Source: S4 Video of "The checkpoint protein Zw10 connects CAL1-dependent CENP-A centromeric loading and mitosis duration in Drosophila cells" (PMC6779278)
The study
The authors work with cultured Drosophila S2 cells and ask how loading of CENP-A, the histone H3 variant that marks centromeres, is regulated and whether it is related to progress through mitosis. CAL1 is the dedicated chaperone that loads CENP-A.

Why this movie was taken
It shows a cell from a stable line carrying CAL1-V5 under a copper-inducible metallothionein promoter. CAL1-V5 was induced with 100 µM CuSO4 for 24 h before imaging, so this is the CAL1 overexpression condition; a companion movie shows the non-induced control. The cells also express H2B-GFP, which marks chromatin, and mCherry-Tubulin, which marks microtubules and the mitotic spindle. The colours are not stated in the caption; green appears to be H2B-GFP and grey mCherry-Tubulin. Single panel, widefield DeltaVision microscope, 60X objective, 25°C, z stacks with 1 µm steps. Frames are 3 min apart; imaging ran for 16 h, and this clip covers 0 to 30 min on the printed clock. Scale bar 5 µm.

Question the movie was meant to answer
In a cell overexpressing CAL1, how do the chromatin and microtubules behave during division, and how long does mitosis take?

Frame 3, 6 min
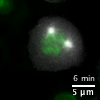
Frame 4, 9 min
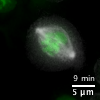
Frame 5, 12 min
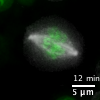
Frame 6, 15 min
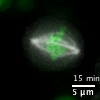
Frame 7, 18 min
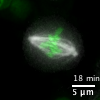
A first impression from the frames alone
Interval from probable envelope opening to anaphase is short, 15-21 min. Seen: tubulin exclusion from the chromatin is lost between 3 and 6 min, and sisters separate between 21 and 24 min. The earlier summary gave 21-27 min for the non-induced companion, judged the same way. Inference: excess CAL1 may shorten mitosis, linking CENP-A loading capacity to mitotic progress. The gain could lie in late prometaphase and metaphase, since the spindle was bipolar by 9 min. One chosen cell per condition and touching ranges make this weak alone.

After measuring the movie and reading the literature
Faster mitosis with extra CAL1, already published
One filmed fly cell from the CAL1-induced culture took 15 to 21 minutes from nuclear envelope opening to chromosome separation, against 21 to 27 in one uninduced companion cell, and the source paper already reports this shortening in over 200 cells.

Two tests the causal claim needs were not found in the paper and cannot be run on its movies: copper without the transgene, and CAL1 that cannot bind CENP-A. What is seen is a short interval in 1 of 1 induced cell and a longer one in 1 of 1 matched control. The claim that CAL1 shortens mitosis is the source paper's own.

In the induced cell tubulin is kept out of the chromatin region at 0 and 3 min and has entered by 6 min: the chromatin-to-cytoplasm ratio goes from 0.70 and 0.65 to 1.38, with the same step in two other masks. Chromosomes are one mass at 21 min and two groups near the poles at 24 min, so the interval is 15 to 21 min. In the non-induced cell clear invasion is seen at 6 min and anaphase between 27 and 30 min, giving 21 to 27 min. Its 3 min frame is borderline (1.05), which could only lengthen that control. Other controls weaken the single-cell contrast: an unmatched line looks like about 18 to 24 min by eye, and a control-dsRNA example is labelled 21 min.

Fig 2F shows these two cells, labelled 18' and 24'. Fig 2G plots over 200 cells with mean bars near 22 and 25 min, and the text gives 10%. The pair shows about twice the mean difference, and 18 min is common among non-induced cells. The effect repeats in a second line. Mild CENP-A overexpression shortens mitosis and CENP-A depletion lengthens it through Mad2. Yet depletion of Mad2 or Zw10 shortens mitosis while lowering CENP-A loading, so the relation is not one-way.

CAL1 remains the likely cause of the population shift. The line is 54% transfected and the movie has no CAL1 marker, so this cell is not shown to overexpress it. In human RPE1 cells excess CENP-A delays mitosis instead, so nothing wider than S2 cells is claimed.

Where the time is saved is open. A bipolar spindle appears by 9 min in the induced cell and by 6 min in the control, leaving 12 to 18 and 21 to 27 min to anaphase. That fits a gain after bipolarity in this pair. But control centrosomes began on opposite sides, and its chromatin stays loose until 27 min, pointing to slow alignment rather than long metaphase. Rescoring the authors' full recordings, with copper-treated parental cells, would test it.

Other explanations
1. Ordinary cell-to-cell variation explains this pair of movies: about 50%. The 6 min gap is two frames and about twice the mean difference in Fig 2G. It does not explain the population shift.
2. Copper or the induction treatment, not CAL1: about 20%, untested. For: induced cells had 100 uM CuSO4 for 24 h, controls were simply non-induced. Against: a 10 uM, 2 h, washed pulse with CENP-A-GFP also shortens mitosis, and CENP-A depletion without copper acts oppositely.
3. Weakened checkpoint: a possible mechanism rather than an alternative. For: shorter taxol arrest and more lagging chromosomes (about 13% against 6%). Against: BubR1, Mad2 and attachment unchanged.
4. Artefact of landmark, display or frame timing: under 5%. Three masks agree and Fig 2F gives the same times.

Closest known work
PMC6779278 (opened): the source; same cells, landmarks and conclusion at population scale. Nothing in the submitted observation is left as new.
PMC5564523 (opened at passages): nearest independent paper. CENP-A-GFP overexpression in human RPE1 cells delays NEBD to anaphase (T50 45 against 30 min): same interval, opposite direction; there CENP-A is mislocalised to arms, whereas the source reports no ectopic CENP-A.
PMC3093364 (opened at passages): new CENP-A is recruited in metaphase in Drosophila cells and CAL1 appears to limit incorporation; no timing effect in the passages read.
PMC7110144 (opened): no match for Zw10, 'mitosis duration' or 'overexpress'.
PMC5155540 (abstract only): a Drosophila BubR1 mutation accelerates mitosis; a checkpoint lesion.

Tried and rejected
Automatic masks in S3 and S9 picked up neighbouring cells; those rows were discarded and S3 redone with a tight crop and fixed disc. S9 ratios are not used. Chromatin width along the spindle axis did not settle where time is saved: the along/across ratio is 0.59 at 15 min and 0.62 at 18 min in S4 (21 min contaminated by a neighbour), but in S3 it is 0.58 already at 6 min, loosens to 0.71-0.86 from 9 to 24 min, and is 0.60 at 27 min. If anything, S3's extra time looks like slow alignment rather than long metaphase, which goes against the metaphase part of the reader's guess. S5, S6 and S7 are other lines at 40X and were not pooled. The induced CENP-A example is labelled 27' in Fig 3E, longer than either H2B-GFP cell here, so durations cannot be compared across lines.

